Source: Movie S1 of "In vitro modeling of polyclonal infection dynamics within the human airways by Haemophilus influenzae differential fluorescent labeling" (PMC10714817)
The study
The authors build plasmids that label strains of the respiratory bacterium H. influenzae with fluorescent or bioluminescent reporters, and use them to study mixed biofilms and infection of cultured human airway epithelial cells by one or two strains.

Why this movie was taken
It is the single-strain infection with R2866, alongside movies of strain 86-028NP alone and of both strains together. Live A549 human alveolar epithelial cells are loaded with LysoTracker Deep Red, which marks acidic compartments (shown white). R2866 bacteria carry plasmid pTBH04 and express mCherry (red); about 30 bacteria were added per cell. Single-plane 2D confocal images, 20x objective, 37°C, 5% CO2, one every 30 s for up to about 1 h; imaging began about 10 min after infection. No clock is printed. Left: whole field, with a red box; right: the boxed area enlarged. Scale bar 20 µm (left); the bar on the right is unlabelled.

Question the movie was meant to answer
Do the R2866 bacteria overlap with acidic compartments of the cells, and how does any overlap change over time?

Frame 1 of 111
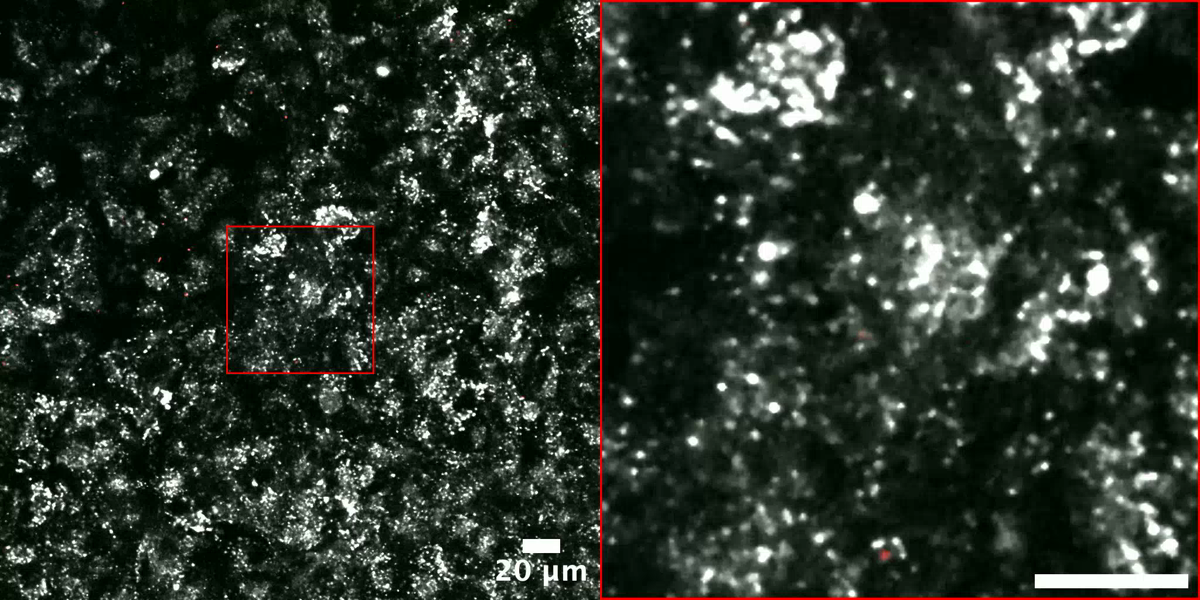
The A549 monolayer is meeting R2866, a nontypeable H. influenzae strain first isolated from a child's blood [PMC3691723], at the stage when contact and early uptake would be expected. The alveolar cells run a degradative pathway in which V-ATPase pumps protons into maturing endosomes and lysosomes. LysoTracker, a weak base, becomes protonated and trapped there, so its signal reports acidity rather than one organelle; in A549 cells it may also include lamellar bodies. In other work, nontypeable H. influenzae enters epithelial cells by macropinocytosis and by receptors, but its acidic fate is not settled: in bronchial BEAS-2B cells at 2 hours, two strains lay in early endosomes and avoided both LAMP-1 and LysoTracker compartments [PMC4647820]. The experiment asks whether R2866 reaches such compartments within about an hour.

At about 10 minutes after infection, the cells hold many acidic puncta, some crowded into dense clusters that are probably perinuclear, so acidification is working across the layer. Cells differ in how much they hold. mCherry-expressing bacteria are few and scattered despite the dose of about 30 per cell, probably because many lie outside this optical plane or have not settled. In the enlarged area, one faint bacterial signal lies among weak puncta below the central cluster, and a brighter one sits beside acidic vesicles farther away. Neither clearly coincides with a strongly acidic compartment, and a single plane cannot tell whether they are attached or internalized.

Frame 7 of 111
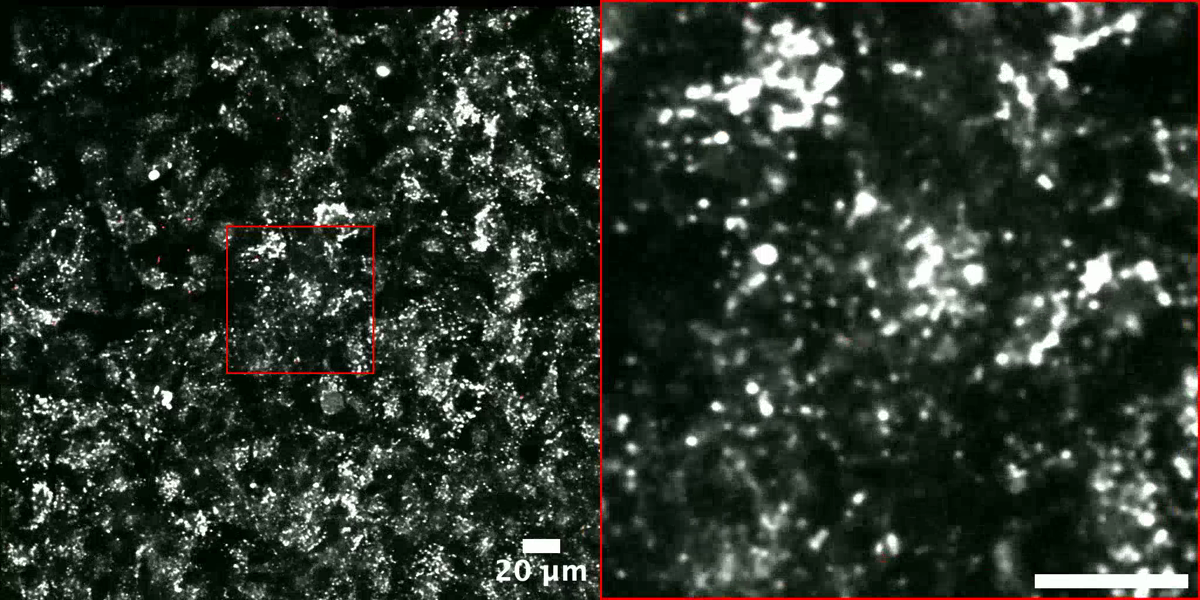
Over these three minutes, R2866 shows two behaviours, neither of which yet amounts to stable residence in an acidic compartment. Two bacteria hold their places, one below the central cluster and one beside a small group of acidic vesicles, so they are probably attached to or inside cells. Others are brief visitors: one appears against a bright vesicle at the edge of the upper cluster, then is almost gone 30 s later while the vesicle remains. That overlap was more likely a bacterium drifting through the plane than delivery to a lysosome. The two resident signals fade together by this frame. Such a brief, shared dip probably means small changes in depth rather than killing or acid quenching of mCherry, although the host vesicles stay as bright and sharp as before.

The host's acidic compartments stay bright but mobile. Large ones barely move, while small puncta reposition between frames and the upper cluster loosens into a more chain-like arrangement, probably through microtubule-based transport. Nothing shows them being recruited to bacteria.

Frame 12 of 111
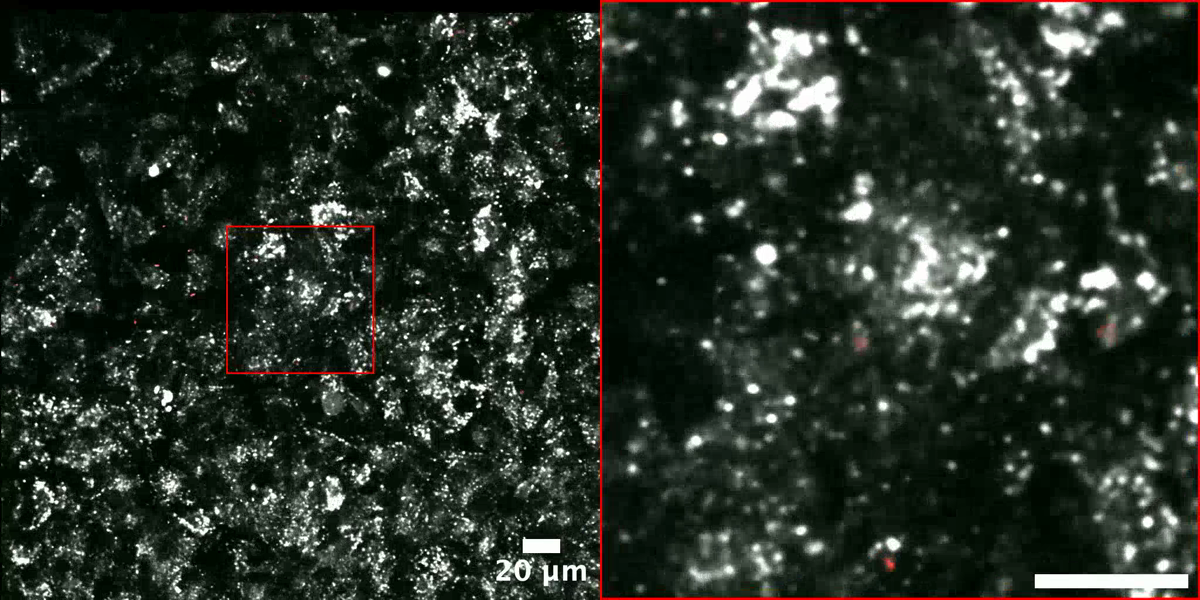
The two resident R2866 bacteria are still in place, which supports the earlier view that their fading was not killing or quenching of mCherry. Within 30 s the one below the central cluster reappears, and the one beside the small acidic vesicles strengthens, becoming the clearest by about 15 minutes after infection. At one point the first dims while the second stays visible, so focus change alone is not enough; each bacterium probably also shifts or tilts slightly in depth. The brighter one still lies beside its acidic vesicles, a micrometre or two away, rather than within them.

A third, diffuse bacterial signal appears in the last minute beneath the large acidic compartments, over weak LysoTracker haze. This could be early contact with a mildly acidic endosome, or a bacterium lying above or below it.

Host traffic continues: clustered compartments regroup and small puncta reposition, but none visibly converges on a bacterium.

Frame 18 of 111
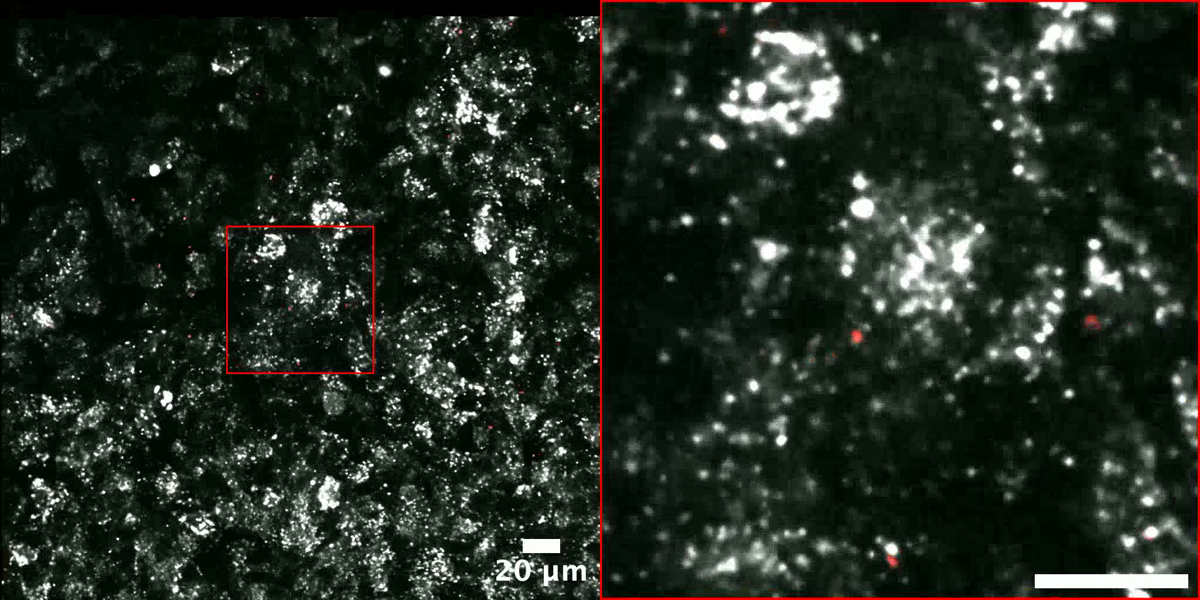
R2866 is holding on at more sites, and its contact with acidic compartments is mostly side by side rather than merged. The diffuse third bacterium persists, so it is a resident rather than a passer-by. Over about 1.5 minutes it becomes compact and bright and abuts the large acidic compartments, then by about 18 to 19 minutes after infection it is dimmer and separated from them by a dark gap. Those compartments regroup at the same time, so this was probably brief apposition, without the lasting overlap expected after fusion with a lysosome.

The bacterium below the central cluster brightens but gains no LysoTracker signal around it. The lowest one still touches its acidic vesicle, a pairing that has outlasted the vesicles' rearrangement; they may share a tether or simply lie close together.

More bacteria are visible across the layer, consistent with settling and attachment, although a small focus shift may contribute: the LysoTracker haze thins and the upper cluster now resolves into a ring, perhaps around a nucleus.

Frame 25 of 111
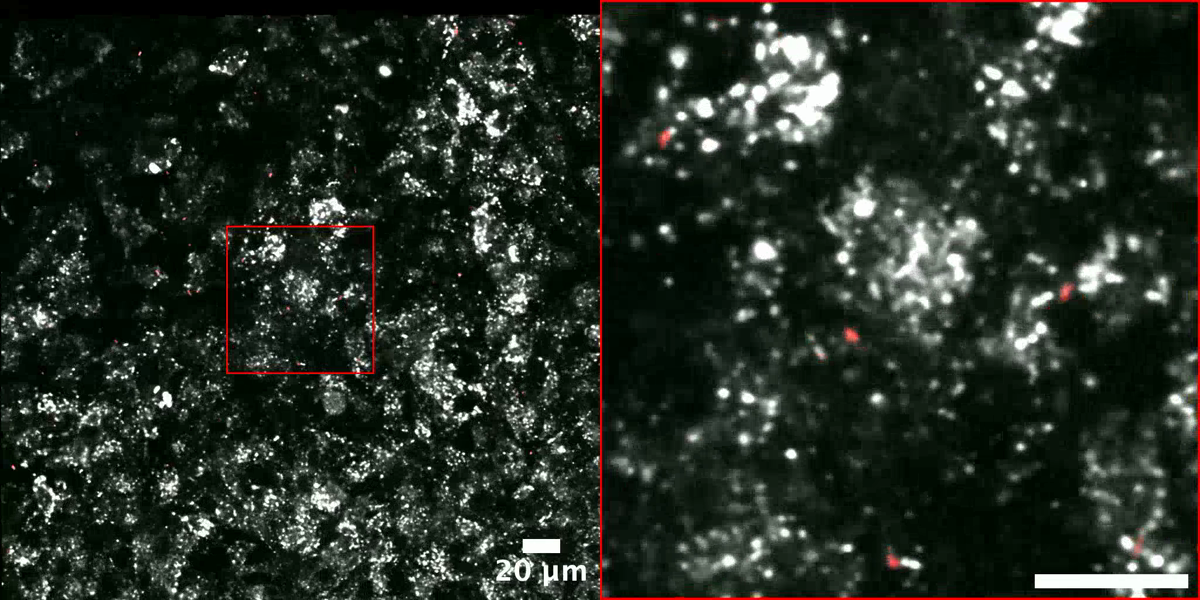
R2866 stays mostly beside acidic compartments, but one bacterium now moves with them and another gives the first hint of true overlap. By about 22 minutes after infection, the bacterium near the large compartments has brightened into a rod and shifted roughly 5 µm, mostly after the midpoint, ending against compartments that rearranged with it. The gap seen earlier was therefore temporary; the bacterium may ride in a transported vacuole, though movement at the cell surface could look similar.

Below the central cluster, the resident stays free of LysoTracker. A faint neighbour, visible for several minutes, gains a weak, elongated LysoTracker signal alongside it in the last minute, and the two nearly merge. This could be an acidifying vacuole, or a vesicle crossing above or below. The lowest bacterium holds still while its vesicle swings from above to beside it, which favours a tether or shared confinement.

Acidic vesicles also spread out from the upper ring, where a bacterium has just appeared among them; other bacteria show up for a single frame.

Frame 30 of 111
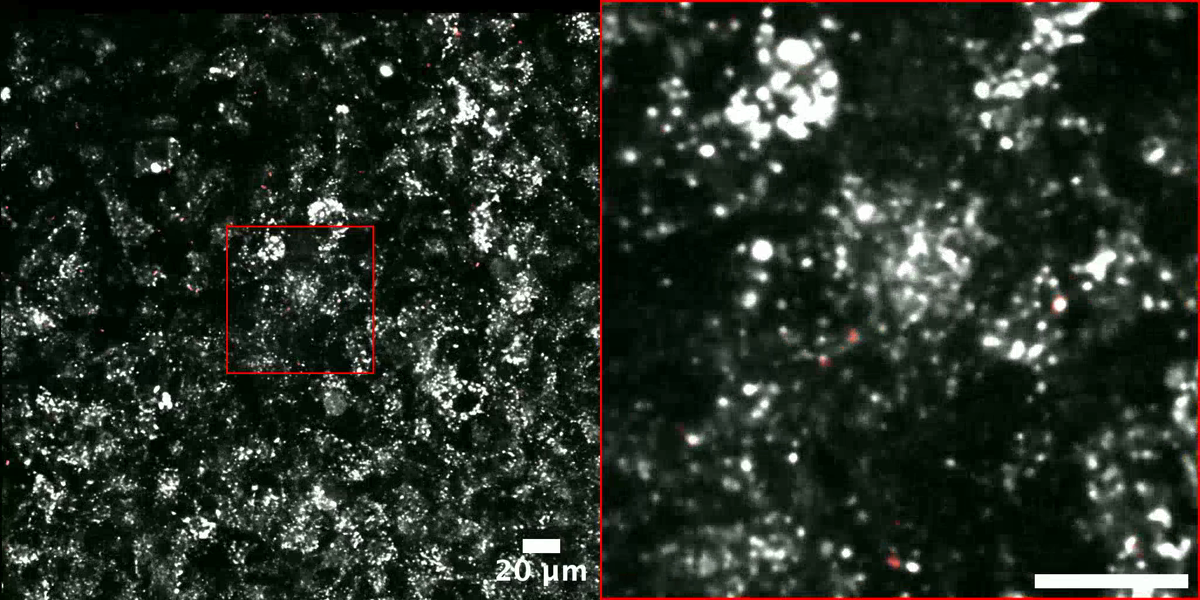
R2866 now makes closer contact with acidic compartments, though enclosure is unproven. By about 24 to 25 minutes after infection, the bacterium near the large compartments, a bright rod for most of the interval, narrows and dims against a chain of LysoTracker-positive vesicles. In the last frame only a thin mCherry edge borders one round, bright vesicle. It may have entered or docked on that vesicle, or simply be partly out of plane behind it; only persistence would favour fusion.

Below the central cluster, the faint bacterium's LysoTracker partner lasts the whole interval, so a passing vesicle is now less likely. It becomes a curved, tubule-like structure ending at the bacterium, consistent with a tubulating endosome in contact, rather than a vacuole around it. The older resident stays free of LysoTracker. Farther down, a small acidic punctum carries weak mCherry for about two minutes, another overlap candidate.

The lowest pair remains side by side, while the bacterium by the upper ring vanishes within 30 s, another brief visitor.

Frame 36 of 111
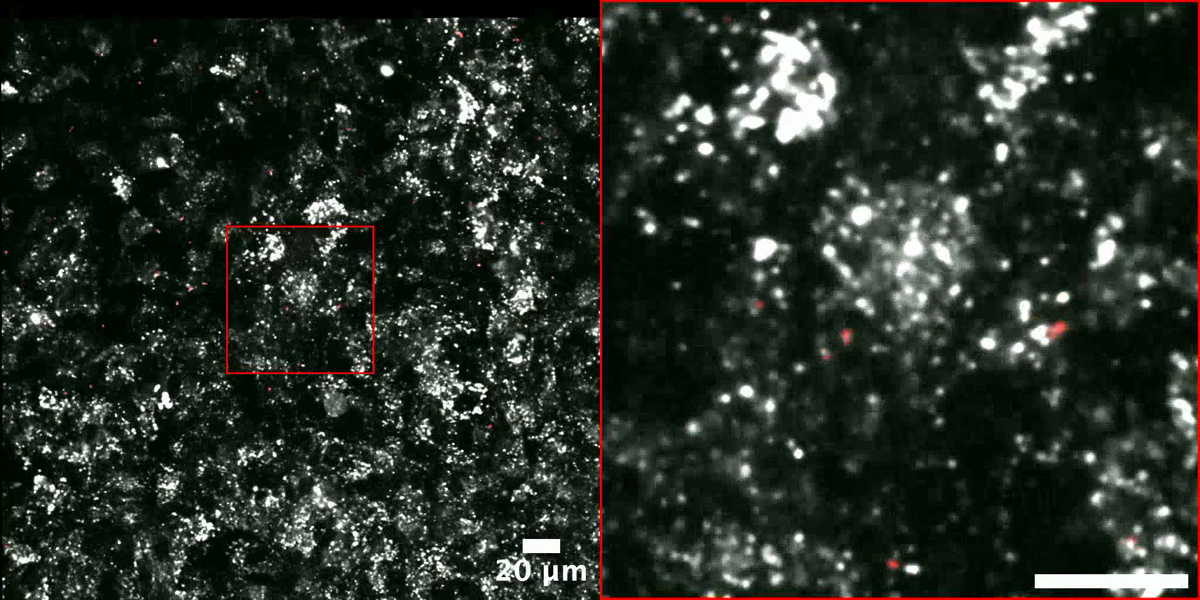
R2866 is exchanging acidic neighbours rather than settling inside one, so the possible entry into the round vesicle now looks like brief docking. Within 30 s the bacterium reappears as a full mCherry body beside that vesicle, and a narrow gap opens a minute later. After another brief contact, the vesicle is left behind and the bacterium, a bright rod, abuts the neighbouring chain by about 27 to 28 minutes after infection. Its end may overlap that chain, but fusion would have kept the first pair together. Repeated contacts fit a bacterium in a vacuole meeting lysosomes, or one at the surface with vesicles passing beneath.

Below the central cluster, the LysoTracker tubule fades within a minute and the faint bacterium returns without it, weakening the case for stable contact with an endosome. The older resident still lacks LysoTracker. The punctum farther down loses its mCherry, while the lowest pair stays side by side.

In the upper cluster, round compartments draw into thicker curved strands, through tight packing or possibly fusion, with no bacterium evident there.

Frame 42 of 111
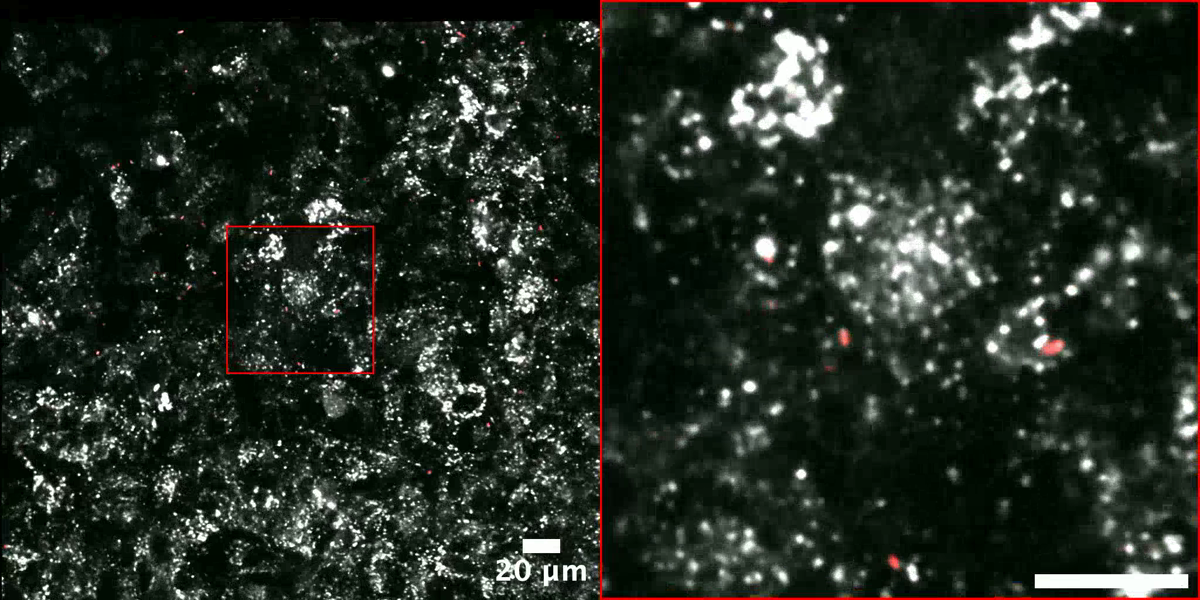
R2866 makes its longest contact yet with one acidic compartment, but still shows no clear enclosure. By about 30 to 31 minutes after infection, the bacterium near the large compartments has kept a bright vesicle at its side while the adjoining chain broke up into a loose ring of puncta. For about two minutes mCherry curves around the vesicle and partly overlaps it, then returns to a rod beside it. Shared movement suggests tethering or confinement, perhaps between a bacterial vacuole and a lysosome; fusion should have spread LysoTracker around the rod.

A second bacterium, weak and intermittent, appears at the edge of the large vesicle left of the central cluster and is there in the last three frames, a new contact candidate. The resident below the central cluster remains free of LysoTracker, and the lowest bacterium ends beside its acidic vesicles, though they dimmed midway.

The upper cluster's strands again resolve into rounder compartments, favouring packing over fusion. Other vesicles line up toward the ring, possibly along a microtubule track.

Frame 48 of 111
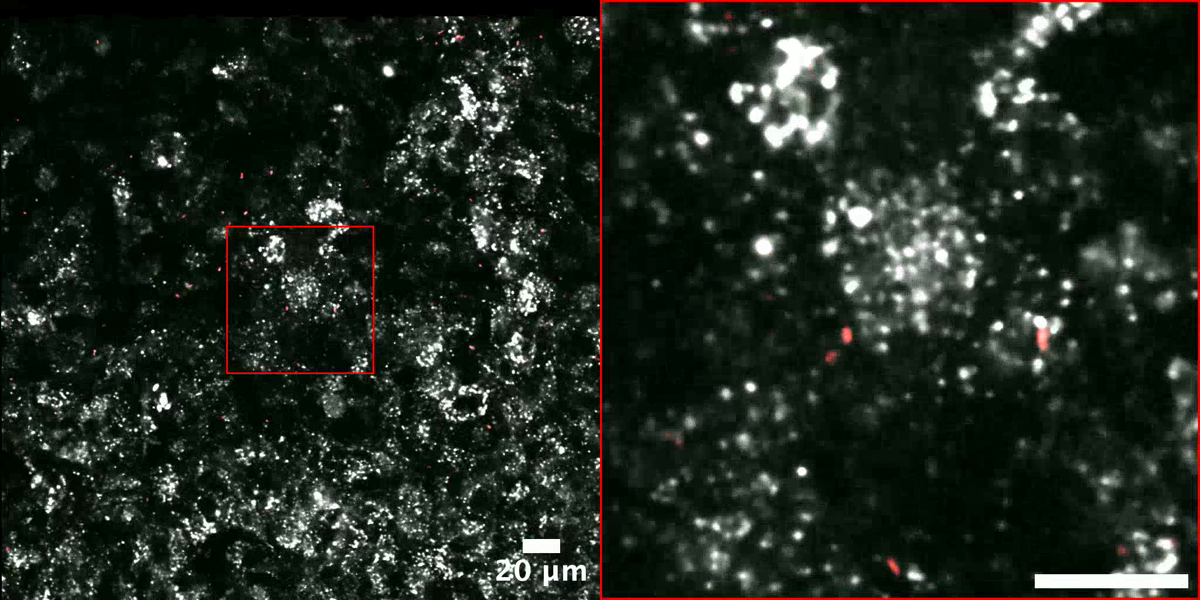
R2866 near the large compartments keeps its acidic company for another three minutes, but as a mobile contact rather than a merged vacuole. By about 33 to 34 minutes after infection, the rod has swung from roughly lengthwise to upright while shifting only a micrometre or two. Midway, mCherry caps a bright vesicle and then overlaps it end-on for about a minute. The rod is whole again in the last frame, with acidic vesicles at its upper end and perhaps over its middle. Pivoting beside vesicles that also move fits a loosely held bacterium, in a non-acidic vacuole or at the surface; LysoTracker still does not outline it.

The contact at the large vesicle left of the central cluster is lost within a minute while the vesicle stays bright, so it was probably transient. The resident below the cluster remains essentially free of LysoTracker, its faint neighbour comes and goes, and the lowest pair holds.

The vesicles lined up toward the ring disperse within about a minute, so any shared track was used only briefly.

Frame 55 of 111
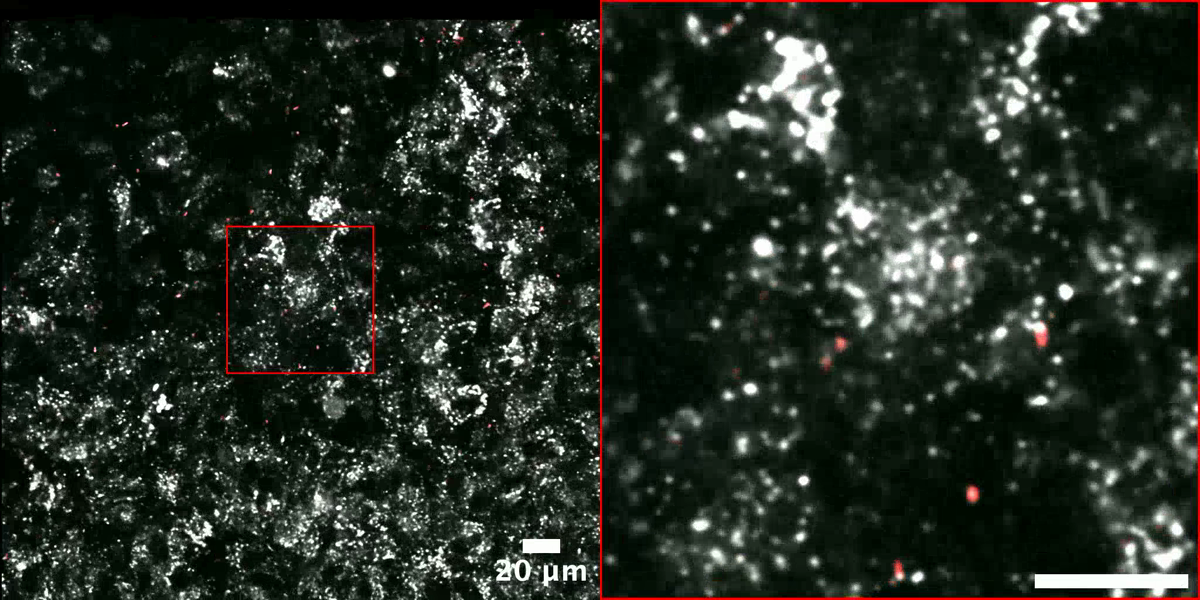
R2866 near the large compartments reaches its closest overlap with an acidic vesicle so far, then partly separates. From about 34.5 to 36.5 minutes after infection, LysoTracker signal moves from the rod's upper end onto its body, until mCherry forms a rim around a bright acidic core. By 37 minutes the rod is whole again, with the vesicle back at its upper end. An acidified vacuole should put LysoTracker around the bacterium, so this reversed geometry and the quick reversal favour a lysosome passing over or under a bacterium it keeps touching. Brief lumenal exchange without full fusion remains possible.

At the edge of the central cluster, one acidic vesicle carries weak mCherry over the last minute or so, a new candidate needing persistence. The resident below remains essentially free of LysoTracker. A bacterium in the vesicle-poor area appears only intermittently and in shifted positions, so it is probably unattached.

The upper ring collapses into thick strands, while puncta below its neighbouring cluster briefly line up, consistent with microtubule transport.

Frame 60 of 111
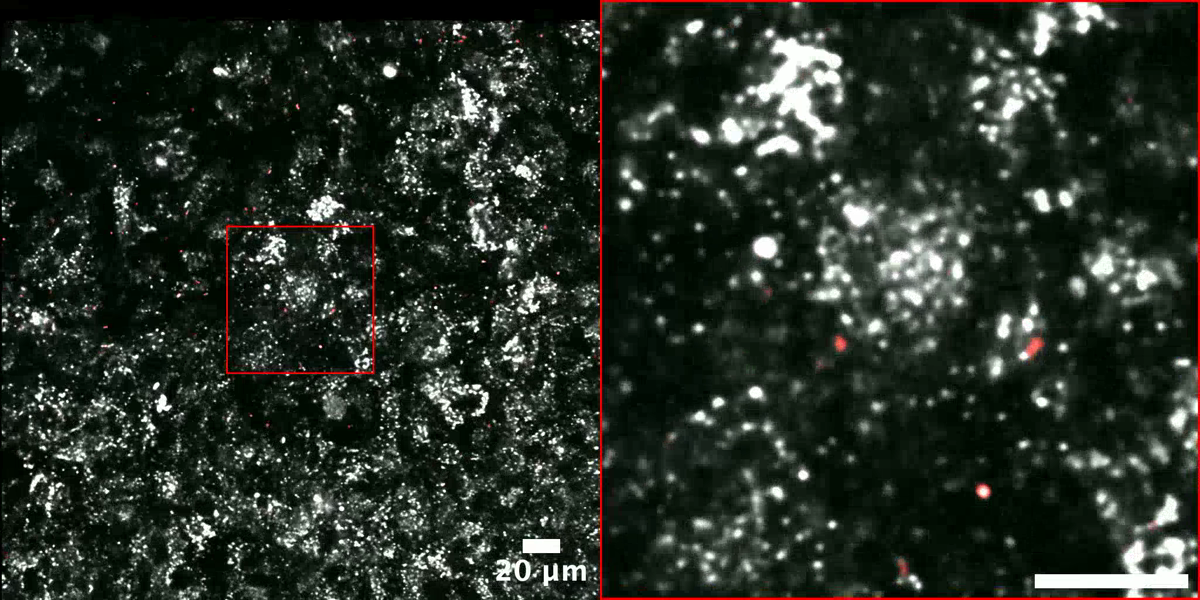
R2866 now shows what looks like a landing that holds. In the vesicle-poor area, a bacterium moves about 2.6 µm in the first 30 s and about 1.2 µm in each of the next two steps, then stays within about a micrometre to 39.5 minutes after infection, as expected if it drifted in from above, touched and adhered. By about 38 minutes a pale centre inside an mCherry rim is clear, and it stays. This could be an acidified vacuole or a docked vesicle, but it is weak evidence for either. The centre was already fairly pale while the bacterium was still moving, an mCherry rim is not what an enclosing vacuole predicts, and R2866 tends to look paler in the middle the brighter its mCherry, so some mCherry probably shows through in the LysoTracker channel. In the study's mixed infection, the brightest mCherry bacteria have the same centres and equally bright bacteria of the other strain do not.

Near the large compartments, vesicles shift around the rod's end and then sit beside it as it tilts, favouring repeated contact over fusion. The central cluster's mCherry-carrying vesicle loses that signal within 30 s. The resident below, with dimmer mCherry, remains free of LysoTracker.

